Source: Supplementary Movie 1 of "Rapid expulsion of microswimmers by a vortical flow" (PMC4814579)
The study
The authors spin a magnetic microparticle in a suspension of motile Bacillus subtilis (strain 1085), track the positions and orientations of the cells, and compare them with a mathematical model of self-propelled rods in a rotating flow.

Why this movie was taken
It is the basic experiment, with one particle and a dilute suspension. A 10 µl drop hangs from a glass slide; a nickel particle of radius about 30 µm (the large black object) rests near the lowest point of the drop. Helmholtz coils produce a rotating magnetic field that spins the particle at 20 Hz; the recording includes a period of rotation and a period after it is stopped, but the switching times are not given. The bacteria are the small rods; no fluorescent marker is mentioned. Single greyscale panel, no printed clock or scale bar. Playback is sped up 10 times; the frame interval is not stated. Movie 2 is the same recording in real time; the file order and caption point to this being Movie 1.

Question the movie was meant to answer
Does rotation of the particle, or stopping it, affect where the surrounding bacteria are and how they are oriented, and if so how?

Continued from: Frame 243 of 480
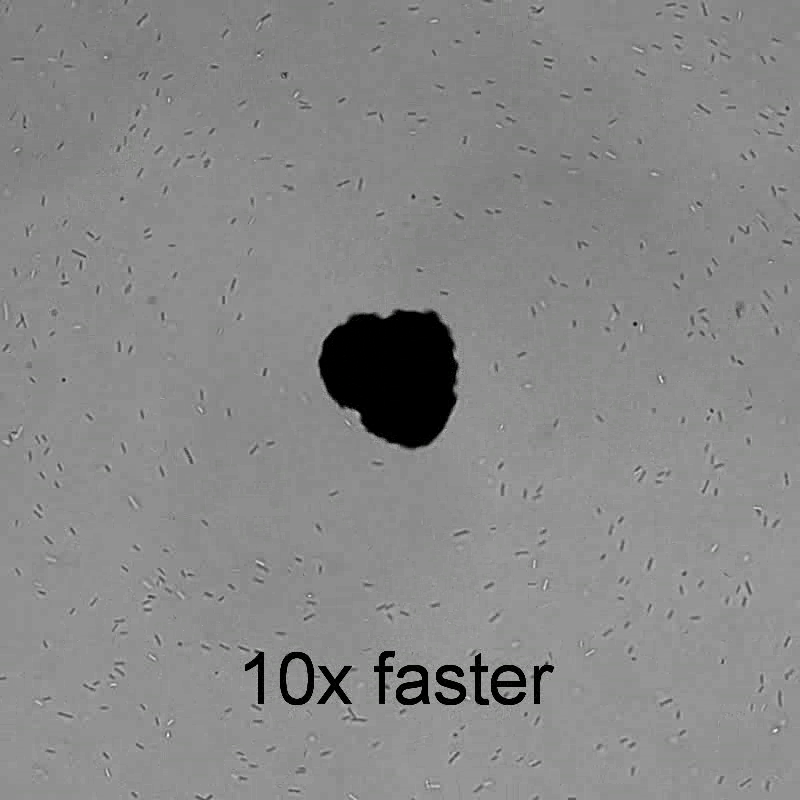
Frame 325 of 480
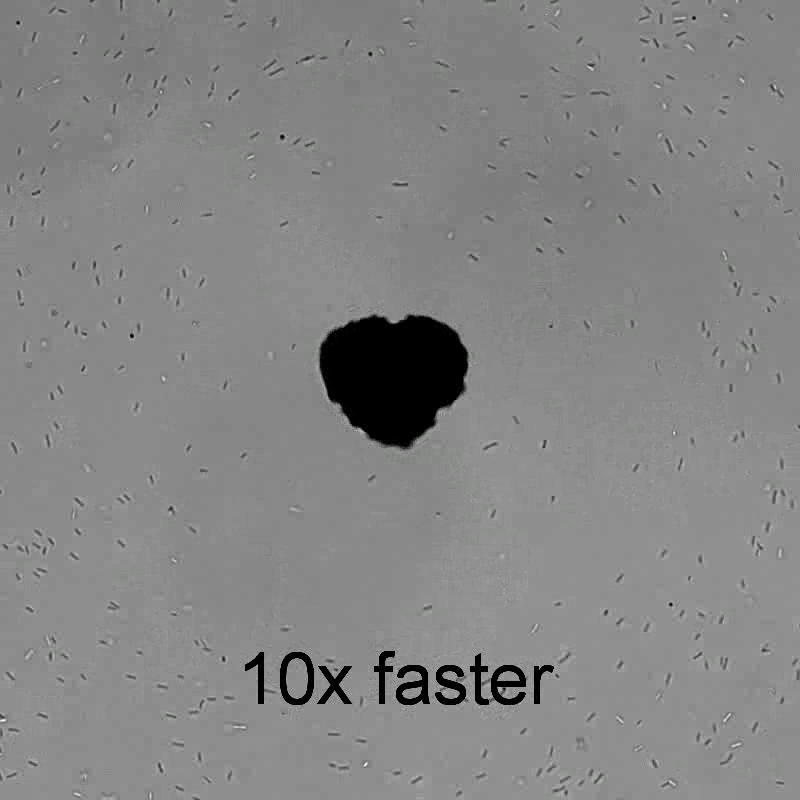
The swimmers keep draining from the inner vortex, so the depleted zone has deepened and spread. The earlier thinning reached about 75 µm from the particle's centre; sparseness now extends to roughly 100 µm, most clearly below the particle, where rods had been fairly common. A few cells still cross the zone, its edge remains gradual, and no dense ring borders it.

Rods farther out still lie mainly along the circulation. Alignment and depletion thus persist together, as expected if shear keeps biasing headings while propulsion carries cells outward faster than random swimming refills the centre. Slow widening over many rotations fits a drift much weaker than the circulation itself. Without a non-motile comparison, though, secondary flow or loss in depth cannot be excluded, and rods in focus again look somewhat fewer overall.

With the particle in the same orientation as before, its notch no longer shows the pale material, which weakens my suggestion of a firmly attached cell.

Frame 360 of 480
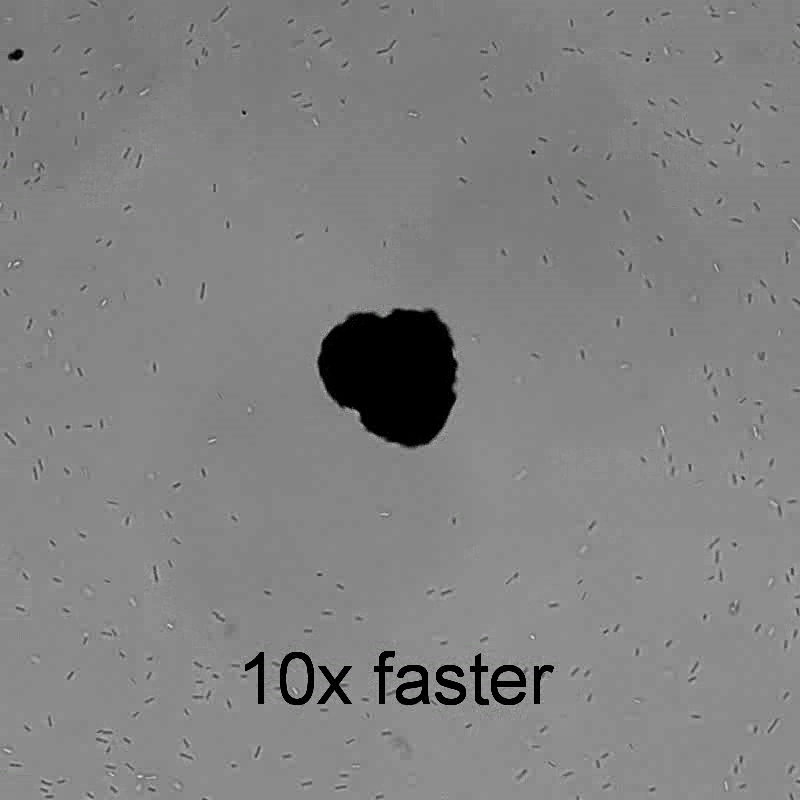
The expulsion of swimmers has slowed but not ended. Cells within about 75 µm of the particle's centre become about a quarter fewer, while at 100–130 µm, where only about half the original density remains, numbers hardly change and no dense ring borders the zone. Probably shear-biased swimming outward is now nearly offset, away from the particle, by cells wandering back in.

The vortex still runs. Over the last three frames, a compact round body about 120 µm out circles roughly 37° counterclockwise per frame, and another at about 135 µm only about 27°. Earlier in the interval, another stayed about 101–106 µm out for nine frames. All keep their radius and focus to within a few micrometres, as passive tracers should, although end-on cells cannot be excluded. That argues against a strong outward secondary flow, but a slow drift could still be hidden.

Farther out, most rods still lie along the circulation, whereas a few inside point across it. Those may be caught mid-turn in the shear, or crossing the streamlines under their own propulsion.

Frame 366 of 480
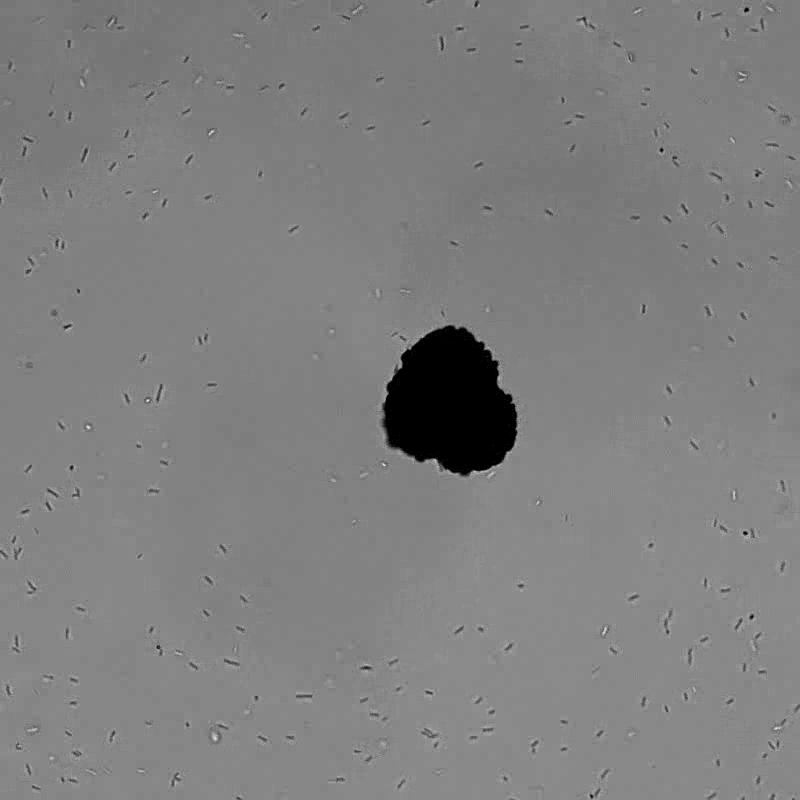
The stirring has stopped, and the vortex has died with it. The recording is cut here, so an unshown stretch of rotation separates this view from the last one. The particle sits nearly 30 µm from where it was spinning. It rocks clockwise and back counterclockwise by about 40°, swinging a pale cell beside it about 10 µm while cells farther out shift only a micrometre or two. It then holds one orientation, and nearby rods move well under a body length per frame. Such an abrupt halt is expected at this scale, where viscosity leaves the fluid almost no inertia. The tenfold label has gone, so steps can be compared with the real-time stirring, which moved cells 14–19 µm per frame at 60–80 µm.

The cells still carry the imprint of the flow. Rods have become sparser still out to well beyond 100 µm, so depletion probably continued during the missing stretch and motion blur did not create it. Nearly two thirds lie within 30° of the former circulation, since swimming and rotational noise have had little time to scramble them. Several faint pale cells lie near the surface, so the inner zone is not empty and earlier counts may have missed out-of-focus cells.

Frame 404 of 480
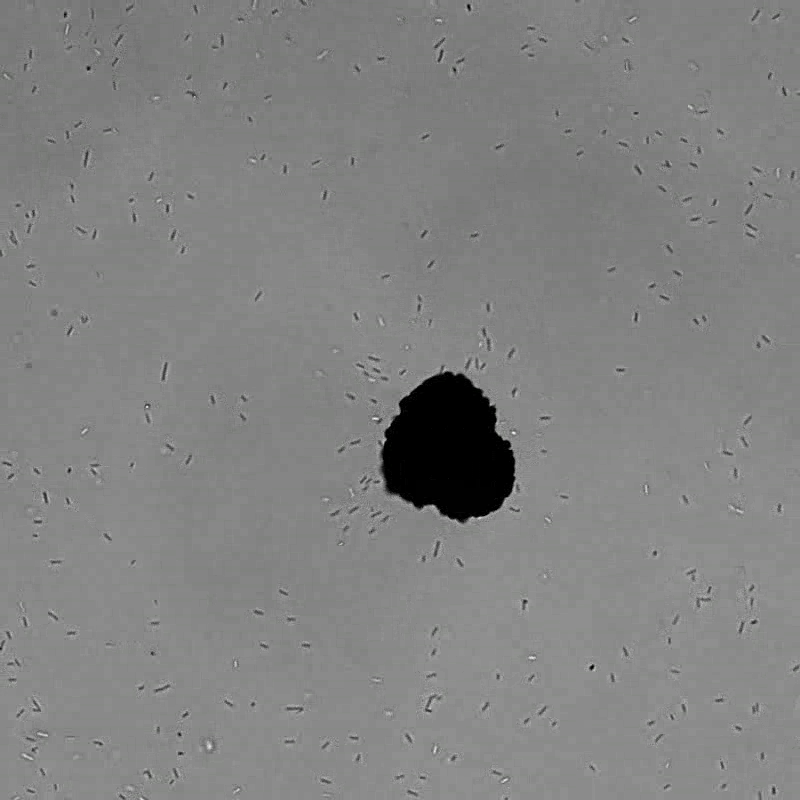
With the vortex gone, swimmers pour out from beneath the particle itself. Soon after the halt, dark rods poke out past its rim on all sides, almost all of them end-first, and then slide free. Several dozen now lie within about 30 µm of the surface, where only a few faint cells were visible at the halt, and about four in five of those nearest it lie within 30° of the radial direction. Traceable rods nearest the surface move outward by roughly 0.5–1 µm per frame, hardly any inward. At that pace, cells leaving the rim when rotation stopped would have reached about this distance.

The zone beyond them remains sparse, so the expelled population cannot have supplied this cloud. Cells could slip under the resting particle before stirring, but arrivals and departures then balanced; this one-way release points to a store. Probably the rotating flow held swimmers in the gap beneath the particle, and they swam free once shear stopped turning them. My picture of pure outward expulsion was therefore incomplete.

The particle slides about 20 µm without turning, back toward the place it held before stirring, but cells radiating on all sides do not suggest a wake. Farther out, headings are losing their alignment, as expected once shear no longer realigns them.

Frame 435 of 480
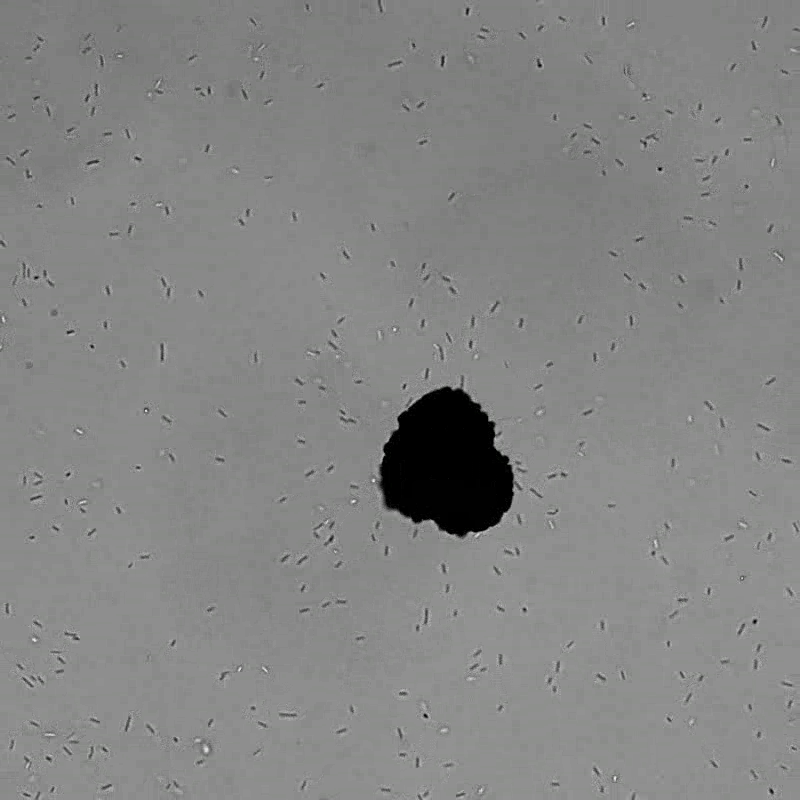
The swimmers released around the particle are still spreading outward and filling the depleted zone from within. Their cloud has widened from roughly 30 µm to about 50–60 µm beyond the surface and thinned. Below and beside the particle, several traceable rods keep moving outward at up to about 1 µm per frame, matching the earlier pace and enough to explain the widening. Such steady expansion favours self-propelled cells leaving a common source over cells merely rising into focus everywhere.

Many of these rods still point roughly radially, though some lie oblique or crosswise. With shear gone, this is probably sorting by travel: cells heading outward get farthest, and few have yet turned away. Others remain against the surface, so release appears spread over time or some cells are stuck.

A sparse band persists outside the cloud, clearest on the notchless flank, while distant headings are mixed. Spinning therefore probably left two populations: swimmers retained at the particle and swimmers kept outside a depleted ring. The particle drifts only about 7 µm without turning, too little to explain spreading on all sides.

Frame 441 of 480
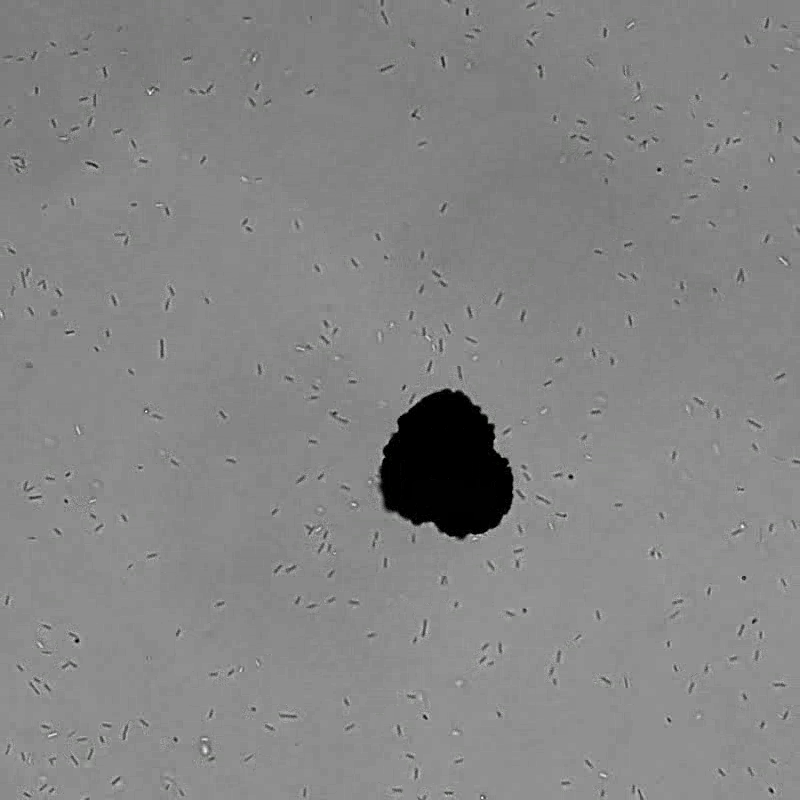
The released swimmers are still spreading, but the movement near the particle is no longer purely outward. On the notchless flank, a pair of rods and several neighbours move about 5 µm farther out along their axes, while two rods in the same region swim about 5 µm toward the particle. Another cell closes in by a similar amount from the sparse band, and one comes from above. Such opposite steps at similar speed exclude a shared current and fit self-propulsion, now roughly 0.8–0.9 µm per frame.

Inward swimmers may be cells from the outer population refilling the depleted band, or released cells that have turned back. Turning is visible: above the particle, one upright rod swings progressively crosswise, and on the notched side another upends into a dark dot. My earlier picture of steady expansion from a common source was therefore too simple. The net spread continues, with the cloud's edge advancing only a few micrometres and a sparse band remaining, but random reorientation is probably beginning to mix the two populations.

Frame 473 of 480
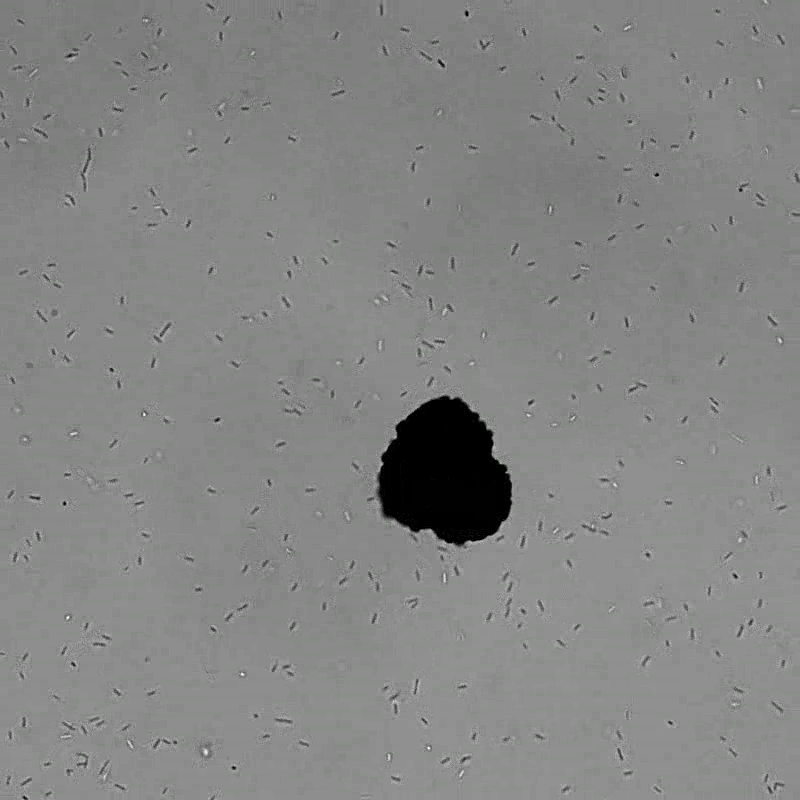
The swimmers are now mixing the released cloud with the outer population, so the pattern left by stirring is fading. Cells have thinned beside the notchless flank, while rods now lie scattered through much of the formerly sparse band on both sides. That band fills from both edges: rods 60–100 µm from the particle's centre move outward about twice as often as inward, while those farther out move inward two to three times as often as outward. Patches remain sparse, notably obliquely above the notched flank, so the layer is not yet uniform.

Below the particle, a pale rod swims away from the surface at just under 1 µm per frame and its darker neighbour at about 0.6 µm. Late departures fit prolonged release, or cells that merely passed beneath the particle. A little farther out, two close neighbours move in opposite directions, one inward and one outward, so self-propulsion rather than flow is redistributing them. Headings are mixed overall, though many rods below remain roughly radial.

Reversal without stirring supports a flow-maintained pattern: shear probably biased headings, propulsion turned that bias into migration, and random reorientation now erases it. The release of cells from under the rim was seen, but how the flow had held them there is hidden by the opaque particle.

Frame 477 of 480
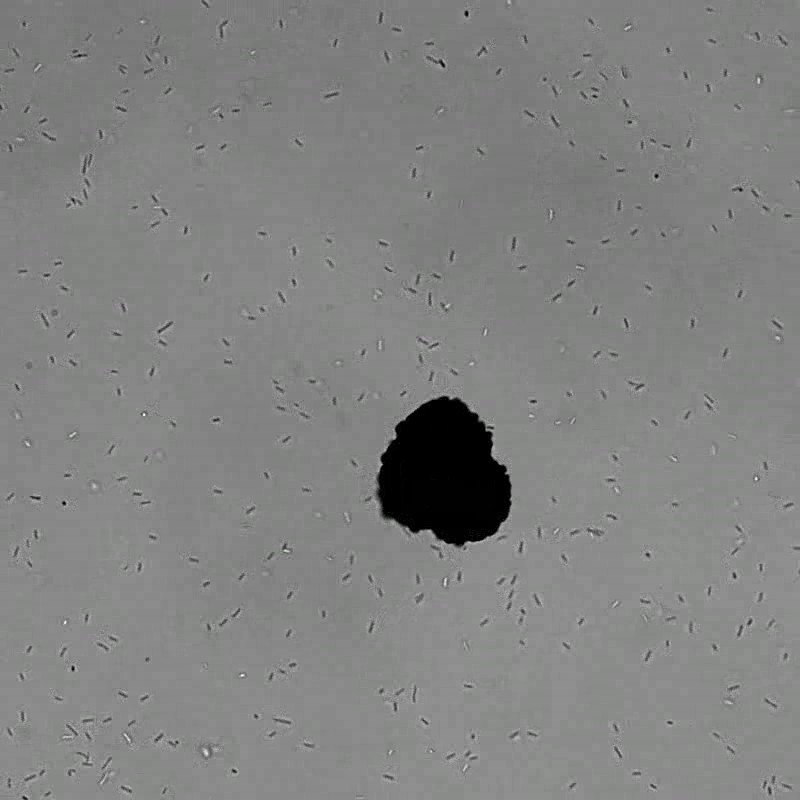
The swimmers are still mixing on their own, with the particle at rest and no return of circulation. Beside the notchless flank, two closely spaced rods slide apart by a few micrometres, one toward the particle and the other away, as self-propulsion rather than a current would produce. Below the particle, the pale rod and its neighbour keep swimming outward at roughly 0.4–0.7 µm per frame.

At the notched flank, a rod gradually projects past the particle's edge, where none was clear before. It is probably swimming out from beneath the particle, as many cells did all round the rim soon after the halt. It does not show that this cell was held there throughout stirring, since a recent visitor would emerge the same way, and cells also slipped in and out before stirring began.

Just outside that flank, another cell upends into a dark dot and tips back within four frames, almost in place. Reorientation thus continues in three dimensions. The sparse patches persist, so recovery remains incomplete.

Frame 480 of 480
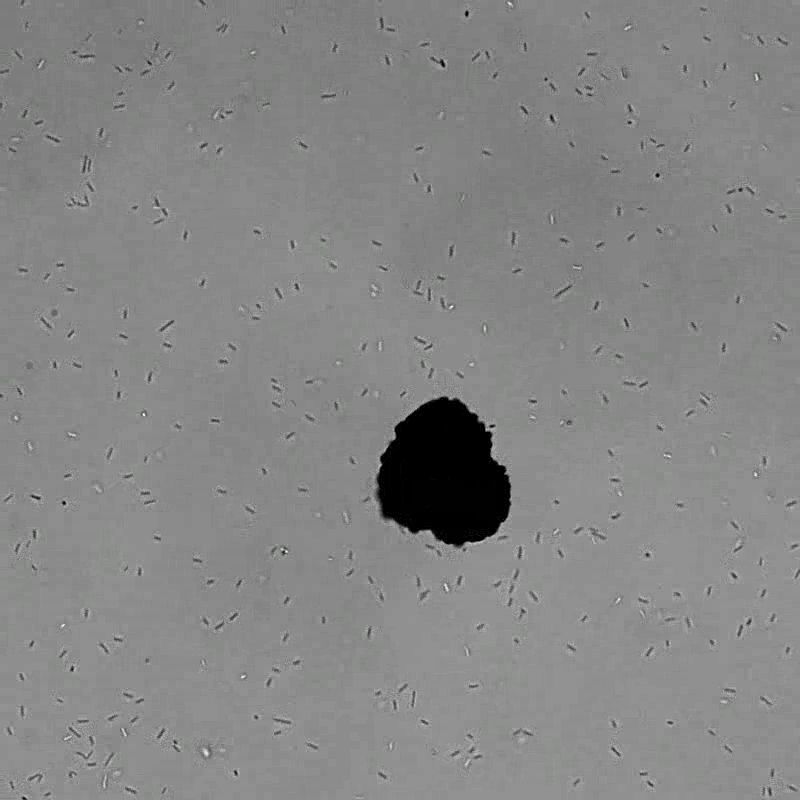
The swimmers are still redistributing under their own power, and the recording ends before the pattern left by stirring has fully faded. Below the particle, two neighbours separate steadily, one swimming about 2–3 µm toward it and the other away, while the pale rod and its companion keep moving outward at about 0.6–0.8 µm per frame.

Beside the notched flank, two pale rods close on each other and overlap in a compact spot. Farther out, two rods line up until they look like one long cell, so some long rods I read as undivided pairs could be chance overlaps. The rod projecting from that flank edges out by only about 1 µm, which leaves emergence from beneath the particle likely but unproven for this cell.

Sparse patches remain and headings are mostly mixed. Circulation imposed alignment and depletion and both relax without it, consistent with shear-steered swimming. The burst of cells from under the rim after the halt shows that the particle hid a population; that the flow trapped it there is an inference.

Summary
Flagellated B. subtilis swim as self-propelled rods. A shared flow both carries them and turns them, so it can steer where they swim. During the baseline (frames 1 to 49), cells moved independently along their own axes, with mixed headings and no depletion, and some slipped in at the particle's rim. Rotation began at frame 50. Only frames 201–360 are sped up tenfold. The recording is cut between 360 and 361, where the real-time version has about 2,900 more frames of rotation. If a real-time frame lasts 1/30 s, which fits the way a 20 Hz particle repeats every three frames, cells swam at about 20–25 µm/s and rotation lasted about two and a half minutes. The fluid circulated counterclockwise; rods aligned with it first beside the particle and then outward. Cells near the particle looked sparser at frame 165 and clearly depleted at 243, with the sparse zone reaching about 100 µm from the particle's centre by 325. Shear probably biased headings so that propulsion carried cells outward across the circular streamlines. After the halt, rods emerged from under the rim on all sides (from about 366) and radiated outward (404), while alignment farther out faded. By frame 480 the sparse zone was partly refilled.

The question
Rotation affects both position and orientation, and the movie shows this clearly. Before it, one third of rods lay within 30° of the circular direction, as chance predicts. During it about two thirds to three quarters did (84–360), and a depleted zone developed without a dense outer ring (243–360). The depletion is still present at 366, after rotation stops, so motion blur did not create it. Stopping lets headings mix and cells refill the zone, from under the particle and from outside (366–480).

The mechanism is answered only in part by this movie alone: individual cells were not followed outward, and fewer cells are in focus late on, so movement in depth may contribute. In a companion recording with killed bacteria, stirred at 10 Hz, cells stay common from about 75 µm outward; closer in, blur prevents a count. This supports a need for propulsion.

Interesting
1. After the halt, swimmers slid out from under the particle's rim and radiated into the still-sparse zone (366–435). Nearest the particle almost none moved inward, whereas before stirring both directions were equally common. Rotation may therefore retain cells beneath the particle, so that the vortex both traps and expels. I am confident of the release and moderately confident of retention by the flow. Imaging fluorescent cells from below a transparent magnetic particle, during and after rotation, would test this.

2. Compact round bodies circled without clear net outward drift during the depletion; one stayed 95–100 µm from the centre for twenty sped-up frames (312–331). If they are non-swimming cells, spores or debris, they suggest that expulsion requires motility, as the killed-cell recording does. Confidence is moderate, because few could be followed for long. Mixing differently labelled motile and flagellum-less or motor-disabled strains in one drop would test it.

3. Before stirring, some cells switched between rod and dot almost in place (15–37). They may be loosely held by one pole or swimming against the air–liquid interface. I am confident that they tilt but unsure why. Three-dimensional imaging with labelled flagella, and comparison with a drop without a free surface, could separate these.

